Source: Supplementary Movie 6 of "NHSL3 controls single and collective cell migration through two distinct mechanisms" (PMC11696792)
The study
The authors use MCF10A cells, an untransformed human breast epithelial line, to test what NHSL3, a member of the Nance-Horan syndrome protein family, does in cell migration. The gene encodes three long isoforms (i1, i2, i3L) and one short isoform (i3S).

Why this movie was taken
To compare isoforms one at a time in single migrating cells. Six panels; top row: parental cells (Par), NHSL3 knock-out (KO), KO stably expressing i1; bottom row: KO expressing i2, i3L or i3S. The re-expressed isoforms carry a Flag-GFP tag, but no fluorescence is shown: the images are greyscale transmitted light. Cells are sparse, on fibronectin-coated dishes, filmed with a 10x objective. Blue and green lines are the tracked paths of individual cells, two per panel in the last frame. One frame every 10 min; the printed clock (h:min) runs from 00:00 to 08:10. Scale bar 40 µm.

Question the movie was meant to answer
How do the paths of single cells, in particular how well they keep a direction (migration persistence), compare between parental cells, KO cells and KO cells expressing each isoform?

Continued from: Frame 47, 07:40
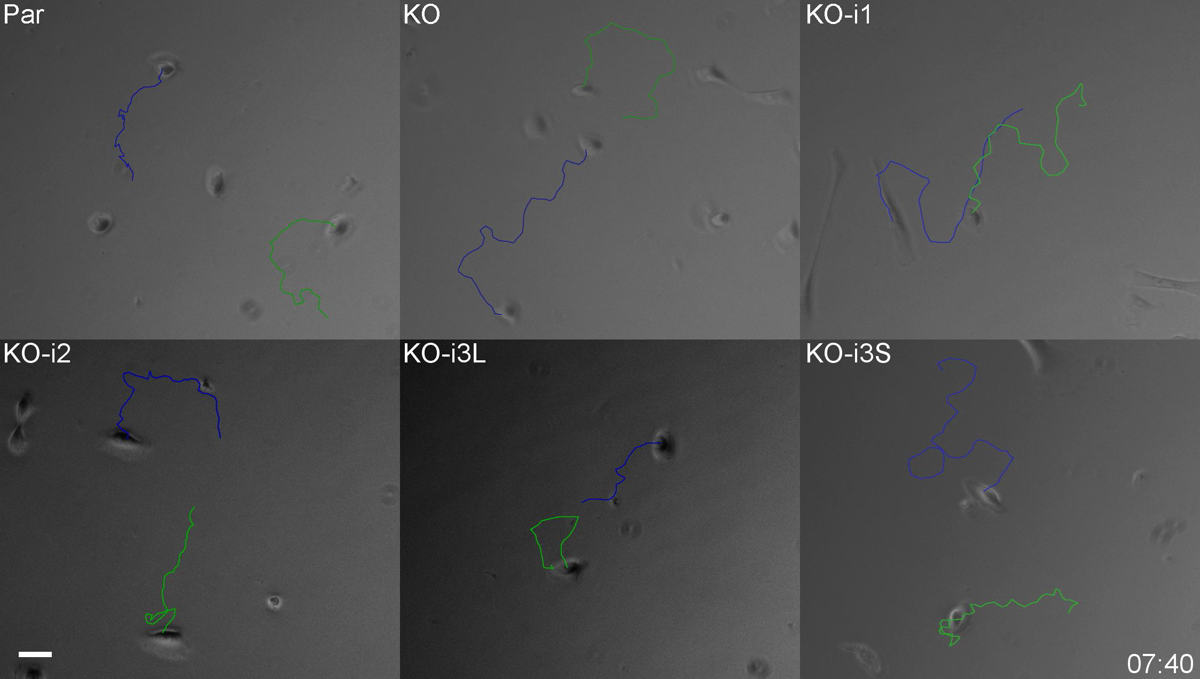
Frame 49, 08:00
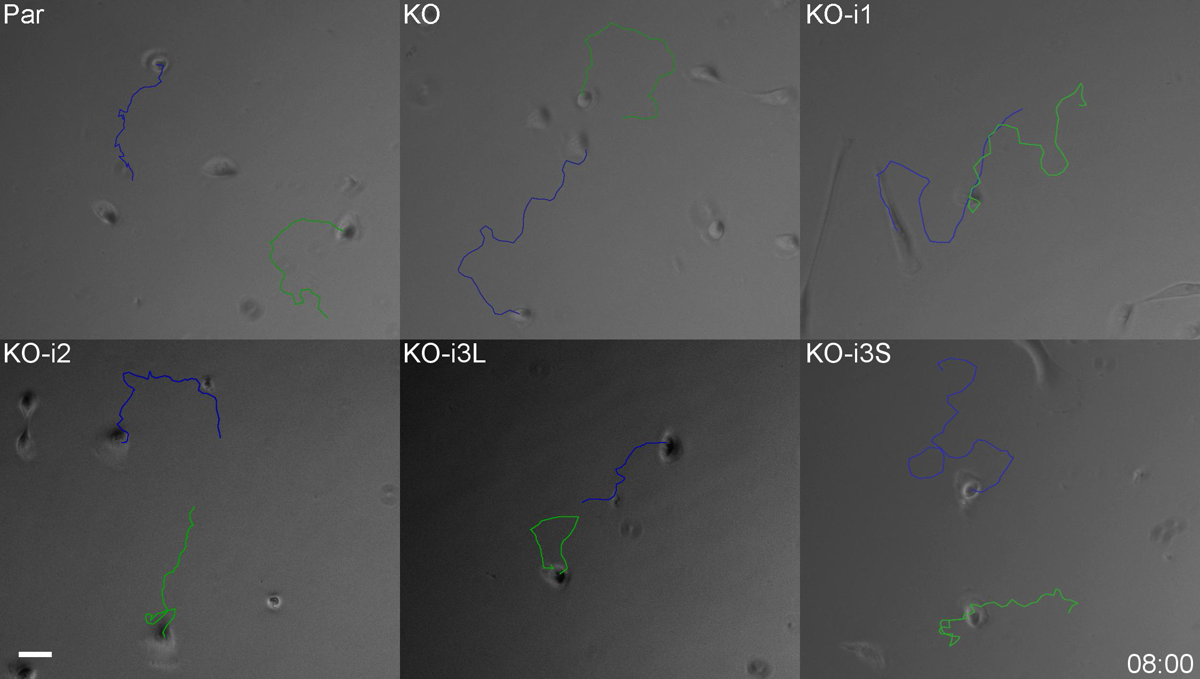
Both tracked i2 cells lose the broadside layout they shared at 07:40. The upper cell keeps its wide sheet through 07:50 while edging down. By 08:00 its right side has withdrawn, leaving a compact body shifted up-left behind a diffuse lower-left fan, and the path hooks back. Adhesions at that end probably released as branched actin faded there. The lower cell narrows earlier, by 07:50, but keeps its sheet below with little net advance, so the shared layout I stressed at 07:40 did not produce sustained travel.

The upper i3S cell rounds up and turns left, losing its tilted spread, while its partner, also rounder, steps right alongside its old track. The zigzagging i1 cell reverses upward in a small loop. The lower-left KO cell curves rightward.

The i2 edge pair draws out into two tapered bodies with a thin connection, resembling the KO sibling dumbbells, although touching parental neighbours looked similar. Persistence remains unranked.

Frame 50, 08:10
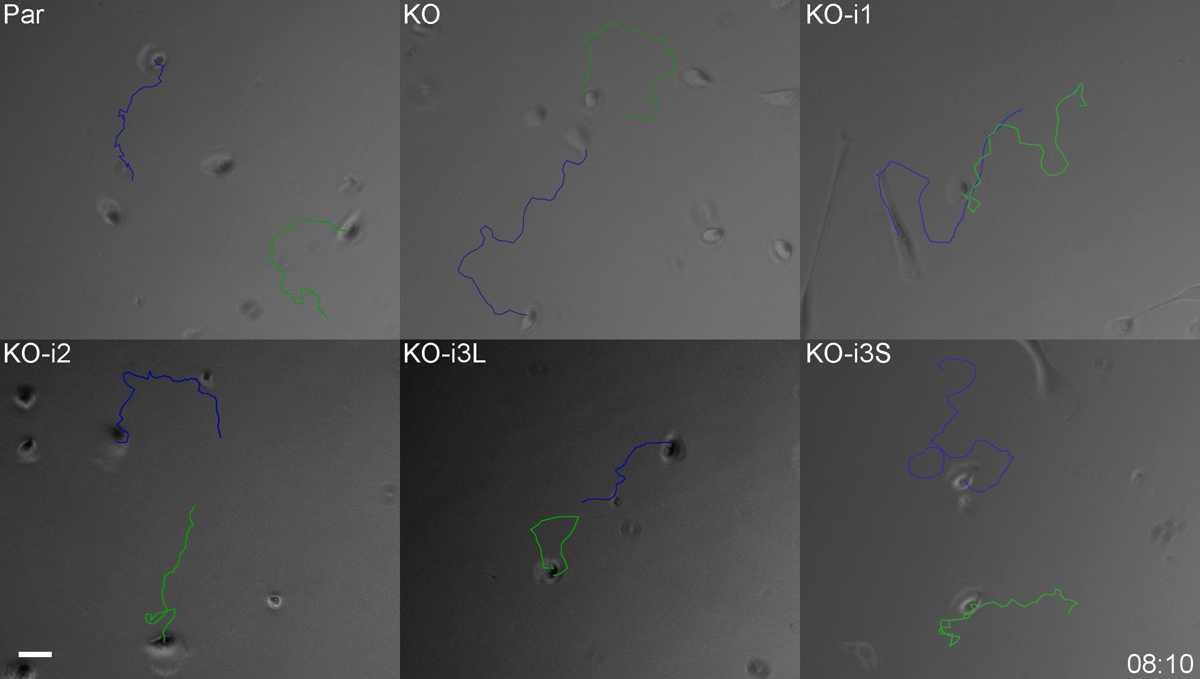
The untracked i2 edge pair separates as its thin connection is lost. Within ten minutes both tapers shorten, the facing ends draw apart and the bodies become compact, probably because tension held in the link was released. This matches the KO siblings' separation, but unrelated KO and parental neighbours parted in the same way, so the pair's origin remains unknown.

The lower i2 cell steps down by roughly 10 µm and spreads broadside again behind a narrower sheet, so its front still steers it, though slowly. The upper i2 cell's fan fades as its body hardly moves, suggesting an unsupported front. The upper i3S cell elongates and curves up-left behind a broad skirt on that side, completing another clockwise turn.

The final paths hint at a difference. Both KO cells leave smooth arcs and long runs: the direction of one 10-minute step predicts the next well (mean cosine about 0.75), against about 0.5 in the more jagged parental paths. Rescued cells spread between about 0.3 and 0.7, and one i3L path closes on itself. Loss of NHSL3 may thus make cells hold direction better, but two tracks per genotype cannot establish that or rank the isoforms; that needs directional autocorrelation across many cells.

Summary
Single MCF10A cells crawled by repeatedly building, keeping or replacing a leading sheet, probably a lamellipodium driven by Rac1–WAVE–Arp2/3. All six genotypes kept motility and front-rear polarity. A new sheet often appeared on a flank 10–50 min before the body turned, as in the upper i3S cell (01:40–01:50) and the upper i2 cell (05:20–06:10). Long-lived fronts gave runs: one i1 cell went nearly straight until about 02:30, and the lower i3S cell headed left until about 05:30. When the sheet rotated around the cell, the path closed into a loop (upper i3S, 03:10–04:50). Fronts also spread without moving the body (lower i2), so adhesion and rear release limit travel too. The i3L cells were the slowest: one crept steadily up and right, about 130 µm net in eight hours; the other crept about 55 µm in five hours, then sped up and looped back to its start by 07:20. Three untracked KO cells divided (00:30–01:10) and their daughters re-spread and separated. Actin, Rac1 and adhesions were not imaged.

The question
Partly. Losing NHSL3 does not abolish migration, turning or the ability to hold a heading. The movie leans toward the opposite of a defect: both KO paths are smooth, and successive 10-minute steps stay aligned (mean cosine 0.77 and 0.73), more than in the jagged parental paths (0.49 and 0.55). KO cells were also faster here (about 45–55 against 31–38 µm/h). Slow cells look more jagged from marking error alone, but in the study's Movie 2, where speeds are similar, both KO clones again hold direction better than parental cells (30-minute cosine 0.64–0.83 against 0.28). Loss of NHSL3 thus probably raises persistence. Net distance does not show this: one KO cell ends about 215 µm from its start, the other about 55 µm. The isoforms cannot be ranked: i1 0.64–0.68, i2 0.28–0.62, i3L 0.41–0.67, i3S 0.47–0.71. The movie's caption credits i3S with the rescue; these two tracks neither prove nor contradict that. Directional autocorrelation across many cells is needed, with speed measured separately.

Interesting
1. One i3S cell turned clockwise three times: its opening hook, the loop at 03:10–04:50 and another from about 06:40. Its front may rotate with a bias. The turns are clear, but an isoform link is unlikely: its partner circles the other way at 05:30–07:00, a KO cell arcs anticlockwise, and i3L and parental cells also curve clockwise. Score signed turning in many cells while imaging a WAVE or Rac1 reporter.

2. By 07:10–08:10 some i1 cells, one tracked, became very long spindles, over 100 µm. The tracked one crept along its own axis behind a small fan at about 27 µm/h, half its average speed. Their rear adhesions may release poorly, or i1 levels may be high. The shape is certain but the cause is not, and a KO cell also grows a long tail. Measure length against GFP level, with paxillin and myosin imaging.

3. KO sisters stayed visibly joined for about 40–100 min. That does not suggest slow abscission: HeLa cells take about 3 h from furrowing to abscission (PMC10445733). Daughters from different KO pairs, and two parental cells, also formed thin links and parted, so a thin link alone does not identify sisters. Tubulin and membrane markers would separate bridges from contacts in both genotypes.

